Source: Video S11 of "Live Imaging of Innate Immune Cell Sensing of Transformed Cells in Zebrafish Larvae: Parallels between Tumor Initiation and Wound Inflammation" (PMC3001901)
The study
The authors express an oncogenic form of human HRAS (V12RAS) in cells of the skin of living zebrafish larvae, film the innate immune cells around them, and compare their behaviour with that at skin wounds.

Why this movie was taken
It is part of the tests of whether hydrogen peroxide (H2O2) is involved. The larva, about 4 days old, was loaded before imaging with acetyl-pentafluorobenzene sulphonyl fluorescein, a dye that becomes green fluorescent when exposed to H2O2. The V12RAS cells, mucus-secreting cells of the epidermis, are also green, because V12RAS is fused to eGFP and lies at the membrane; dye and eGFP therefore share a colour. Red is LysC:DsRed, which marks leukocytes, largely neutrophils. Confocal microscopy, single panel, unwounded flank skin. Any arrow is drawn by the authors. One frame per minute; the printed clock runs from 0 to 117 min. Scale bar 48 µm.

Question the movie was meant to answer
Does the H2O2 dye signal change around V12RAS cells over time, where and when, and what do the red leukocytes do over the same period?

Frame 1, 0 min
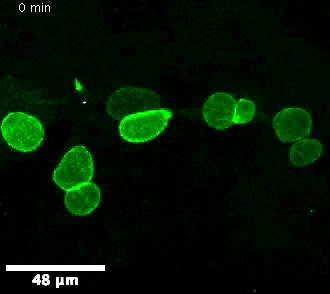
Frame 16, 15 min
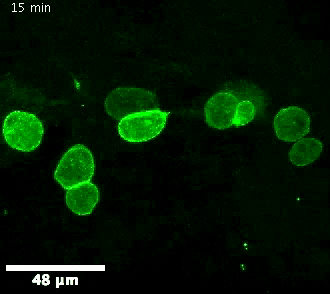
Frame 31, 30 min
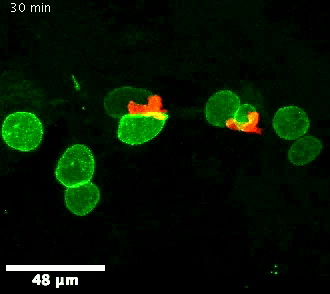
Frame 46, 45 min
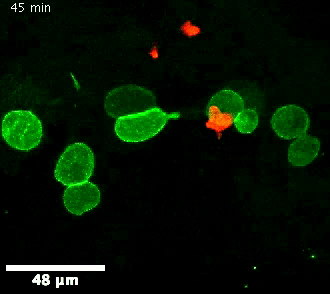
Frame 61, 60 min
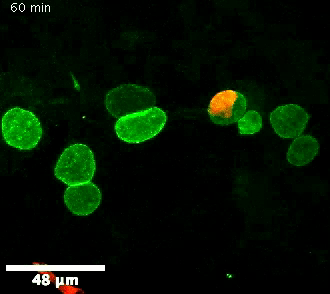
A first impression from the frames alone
A one-sided, cell-sized haze appears before any visible leukocyte; the small V12RAS cell later swings away from that side. Seen: a diffuse glow without a sharp V12RAS-eGFP rim appears at 10 min and peaks at 13-15 min. It lies on one side of the small cell and has largely faded by 25-30 min. The first leukocyte appears at 16 min, and at 23 min one is curved over that same side of the small cell. The small cell then shifts away from the haze side. Established: the dye reaction is essentially irreversible, so fading needs leakage, bleaching, cell loss or a focus change. Inference: one ordinary skin cell may have converted dye and then leaked, left or been extruded, pushing its neighbour. That would make a healthy neighbour, not the RAS cell, the source. A faint field-wide brightening at the same time and an out-of-focus eGFP cell remain serious alternatives.

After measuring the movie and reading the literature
Peroxide pulse beside cancer-like skin cells, already reported
In this one larva a cell-sized green glow flared once, strongly, beside one of four pairs of RAS-expressing skin cells a few minutes before the first white blood cell came into view; the authors already marked and reported it, and the idea that a glowing neighbour was expelled and pushed the RAS cell aside does not fit the timing.

Undecided first: no depth stack, unloaded control, second sensor colour or neighbour marker is available, so the cell of origin and the chemistry are untested here.

The movie asks whether peroxide dye brightens near RAS-expressing skin cells before leukocytes come. It does so strongly once, at 1 of 4 pairs. A diffuse lobe beside two touching V12RAS cells rises from 18 +/- 1 to 66 grey levels between frames 10 and 16, then falls to about 42 by frames 20-22 and 21 by frames 38-42. Rings round the pair rise by 19.5 and 10.8; rings round the other seven cells by 1.5-3.9. The lobe is cell-sized and lacks an eGFP rim, but it caps both cells, and parts of both brighten with it. No red cell is in view until frame 17; leukocytes reach the pair from frame 20, and one lies over the small cell at frame 24. The observation is real, with that correction of place.

The small cell later swings about 36 degrees round its partner, more than two control pairs. But the axis moves only 5 to 8 degrees while the haze is bright. The first clear step, in frames 22-27, comes with a leukocyte on the cell, and turning continues to about frame 71. The large cell moves toward the haze side. Expulsion of a glowing neighbour that pushes the small cell is therefore not supported. Leukocyte contact or slow rearrangement fits better, but this is one pair and the two cannot be separated.

Several measurements count against a simple neighbour-cell reading. A cell-free patch and two dim RAS cells brighten at the same minutes, so a focus change or wider episode remains possible. The lobe brightens again in frames 43-47 by 13.8 levels, above the 99.9th percentile of background windows, but the change is blocky and a cell-free patch below the pair later changes by 14.0. Frame 48 is a copy of frame 1 and must be ignored.

The source paper already reports the event: pulse at 11 min, neutrophil within 5 min, arrow in frame 12, and Figure 6B-D outlines the lobe. It names neighbouring normal cells and, from DUOX chimeras in Figure 7, concludes that both transformed cells and neighbours are sources. A review repeats this. No other movie is described as dye-loaded; a detector that finds this haze gave 1 small hit in 7 unloaded panels. The remainder is single-instance and minor.

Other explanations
1. Departing or extruded neighbour pushes the small cell (first reader). FOR: the axis turns away from the lobe, and the haze fades. AGAINST: 5 to 8 deg only while the haze is bright; the first clear step comes with leukocyte contact and the turn runs to about frame 71; the large cell moves toward the haze side (x 220 to 231, y 110 to 105). The re-brightening also speaks against departure, but weakly, being near compression level. Untested: no membrane marker. About 5%.
2. Leukocyte contact or slow rearrangement turns the pair. FOR: timing at frames 22-27, repeated contacts. AGAINST: 1 pair, leukocytes disturb some fits, no leukocyte-free control; leukocytes also touch other pairs, of which the two tracked turned little. About 60% for the two combined; they cannot be separated.
3. Focus or depth change shows an out-of-focus eGFP cell or layer. FOR: synchronous rise of two dim V12RAS cells and a cell-free patch; rim contrast of rt1 rises 25 to 30. AGAINST: no lateral shift; the dim cell and patch nearly returned by frames 20-22 while the lobe stayed; cell L hardly changed. rt1 stayed raised (72.6), which does not help either way. About 20%.
4. Wider oxidation episode with its strongest point at the pair. FOR: synchronous rises. AGAINST: one event; focus not excluded. About 25%, compatible with the best reading.
5. Dye-bearing leukocyte without DsRed. AGAINST: stationary for tens of minutes. About 5%.
6. Compression: rejected for the first haze (+48 levels); accepted for frame 48; may contribute to the second brightening.

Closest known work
PMC3001901 (opened; source): the same event, order, neighbour reading and outline. What is left is only the 1-pair swing, the decay course, the weak second brightening and the synchronous rises. PMC7226149 (opened by search terms): review, H2O2 released by preneoplastic cells and neighbouring cells in the skin, citing the source. PMC3629559 (opened by search terms): calcium wave activates DUOX and H2O2 at Drosophila wounds; wounds, not oncogenic cells. PMC3001900 (opened by search terms): commentary on the source. PMC8664939, PMC6224566, PMC8933407 (search openings only): extrusion or elimination of the oncogene-expressing cells themselves in zebrafish, not loss of a peroxide-positive normal neighbour.

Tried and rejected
Watershed tracking of the pair failed when the haze merged outlines, replaced by a circular-edge tracker. Lateral drift rejected. Hidden red leukocyte in the early haze rejected: red in the lobe is about 0-1 before frame 17. The apparent snap-back of the pair at frame 48 is a copy of frame 1. Extrusion-and-push rejected on timing and direction. A strong second pulse was downgraded after a null test: real-sized but blocky, and matched by a cell-free patch.

